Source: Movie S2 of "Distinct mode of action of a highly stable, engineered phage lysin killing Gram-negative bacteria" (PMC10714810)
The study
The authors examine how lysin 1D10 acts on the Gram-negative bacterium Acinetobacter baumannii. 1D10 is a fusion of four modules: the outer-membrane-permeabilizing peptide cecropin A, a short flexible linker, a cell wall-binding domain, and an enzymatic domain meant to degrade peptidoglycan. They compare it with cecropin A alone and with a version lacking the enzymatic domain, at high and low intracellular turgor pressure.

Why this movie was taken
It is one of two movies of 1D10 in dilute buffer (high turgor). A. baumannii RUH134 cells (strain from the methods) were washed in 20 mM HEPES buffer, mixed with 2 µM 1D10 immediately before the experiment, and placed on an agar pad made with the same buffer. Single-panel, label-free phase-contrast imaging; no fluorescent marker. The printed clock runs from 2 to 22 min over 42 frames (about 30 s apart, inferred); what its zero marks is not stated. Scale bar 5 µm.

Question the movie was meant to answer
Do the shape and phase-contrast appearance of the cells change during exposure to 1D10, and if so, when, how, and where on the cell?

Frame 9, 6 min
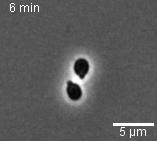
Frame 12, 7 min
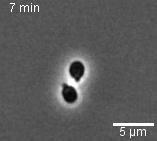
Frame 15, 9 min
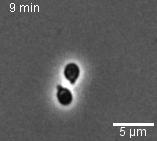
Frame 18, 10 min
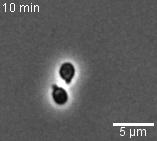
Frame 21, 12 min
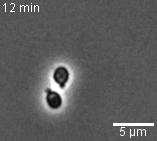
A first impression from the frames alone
The two bulges have opposite contrast to their bodies, and the cell with the dark knob empties first. Seen: from about 10 to 14 min the teardrop cell has a dark knob on a greying body, while the sister has a paler knob and pale pocket on a body that is still dark. Inference: the bulges may differ in content. The teardrop cell's knob may be a hernia of inner membrane and cytoplasm, straining the inner membrane so it leaks early; the sister's may be mainly outer membrane or periplasmic fluid, continuous with the pocket, leaving its cytoplasm sealed longer. This would tie the four to five minute lag to bulge type, which the notes leave to chance. Caution: only two cells, knobs near the resolution limit, and knob darkness depends on focus and halo.

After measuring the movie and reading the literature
Two bacterial bulges look opposite but nearly match
In one pair of bacteria attacked by an engineered enzyme, one bulge looks dark and the other pale, but measured at equal distance from the cell they are nearly alike, and in both cells fading starts beside the bulge; what differs is how fast the fading spreads through the rest of the cell.

First, what is missing: no test here can say what a knob contains. That needs membrane and compartment markers, and only one pair shows the proposed contrast.

Lysin 1D10 weakens the wall of Acinetobacter locally; under high turgor a knob pushes out and the cell then loses its dark phase contrast. The first reader saw two sisters with opposite knobs, dark on a greying body and pale on a dark body, and proposed that knob content decides which cell empties first.

The literal picture is there in 1 of 1 pair. Against its own body the upper knob is darker (17 vs 49 at frame 19) and the lower paler (46 vs 20). The upper cell empties first, by 2 to 5.5 min depending on region and threshold.

Knob against knob, the difference nearly vanishes. Just outside the first-frame outline the upper reads 19-25 and 49-56, the lower 25-32 and 57-59. That leaves the upper 5-10 levels darker, in the first reader's direction, but further out the lower knob, being longer, is the darker. Most of the 'opposite contrast' comes from the bodies. Nor is the pocket special to the lower cell: both bodies pale first near the knob. Near-knob grey levels then run together, though by rise above frame 1 the lower starts 4 frames later. What clearly differs is spread: the farthest pixels follow 6 frames later in the upper cell and 17 in the lower.

Movie S1 (same lysin, septal bulges) is a small independent test. In 4 of 4 cells or pairs the knob starts equally dark (53-62), though bodies empty at frames 10 to 19. One has a dark knob and a pale pocket together, which the two classes forbid. Emptying follows bulge onset, but that trend rests on one late cell. Paling starts nearer the knob in 3 of 4, one of them weakly, and not in D.

Clear bulges were absent in the CecA and CecA-linker1-CBD movies opened; 1D10 in serum shows one ambiguous appendage. A bulge-free S6 pair ends unequally emptied, though its order reverses at low thresholds, and S3 sisters barely differ.

I favour one optical kind of bulge and different rates of spread; the cause of the difference is untested. The paper already says that polar bulging comes with contrast change starting at a pole and apparent cytoplasmic release; its Fig S2 graph could not be opened. What is left is variation between two cells, so the score is low.

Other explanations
1. Bulge content sets emptying time (first reader), about 6%. For: opposite sign against own body, dark-knob cell empties first (1 of 1 pair), upper knob 5-10 levels darker close to the body. Against: longer lower knob darker further out, 4 of 4 S1 knobs alike despite different emptying, S1 cell A with both features. Phase contrast cannot exclude it.
2. Earlier bulging in the upper cell, about 35% as a contributor. For: teardrop already in frame 1, distal window 69 vs 134; near-knob rise 4 frames earlier; S1 cell B. Against: near-knob grey levels match; first minutes not filmed.
3. Ordinary differences in permeabilization between sisters, about 45% as a contributor. For: bulge-free S6 pair passes 100 at frames 15 and 34. Against: at 50 and 60 that order reverses (8 vs 6, 10 vs 9) because baselines differ, and S3 sisters differ by only 1 frame. One pair for, one hardly.
4. Focus, tilt or halo, about 10% as sole cause of the body lag: rims look sharp throughout, but focus was not measured. It may account for the small tone difference of the knobs.

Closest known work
Nearest: PMC10714810 (source, opened): same movie, bulging and contrast change starting at the pole. Left over: a comparison of two sisters, which does not support two bulge types.
PMC8372035 (passages opened): single-cell beta-lactam bulging in E. coli; membrane bulge from a wall defect with variable lifetime. Differs: drug, organism, explosive lysis, no classes of bulge content in the passages read.
PMC4291224 (passages opened): A. baumannii releases single-membrane vesicles and, rarely (0.23%), double-membrane ones with cytoplasm. Differs: vesicles in untreated cultures, not lysin bulges, no link to emptying.
PMC11851708, PMC5509375: search abstracts only. Cecropin single-cell work (source ref. 14) known only through the source text.

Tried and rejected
Ellipse fit to define knob distance failed; replaced by neck-aligned profiles, where the neck is misassigned in some early and late frames, so frames 14-24 are relied on. First S1 tracking lost cells B and C; redone with shared drift. Distance from the frame-1 outline includes early protrusions. The general claim that paling starts at the knob failed in S1 cell D, whose knob sits at a constriction already paler at frame 1. A firm 'no bulges in serum' was dropped after a closer look at S4. S3's right pair could not be separated. S7 only viewed; S5 not opened.

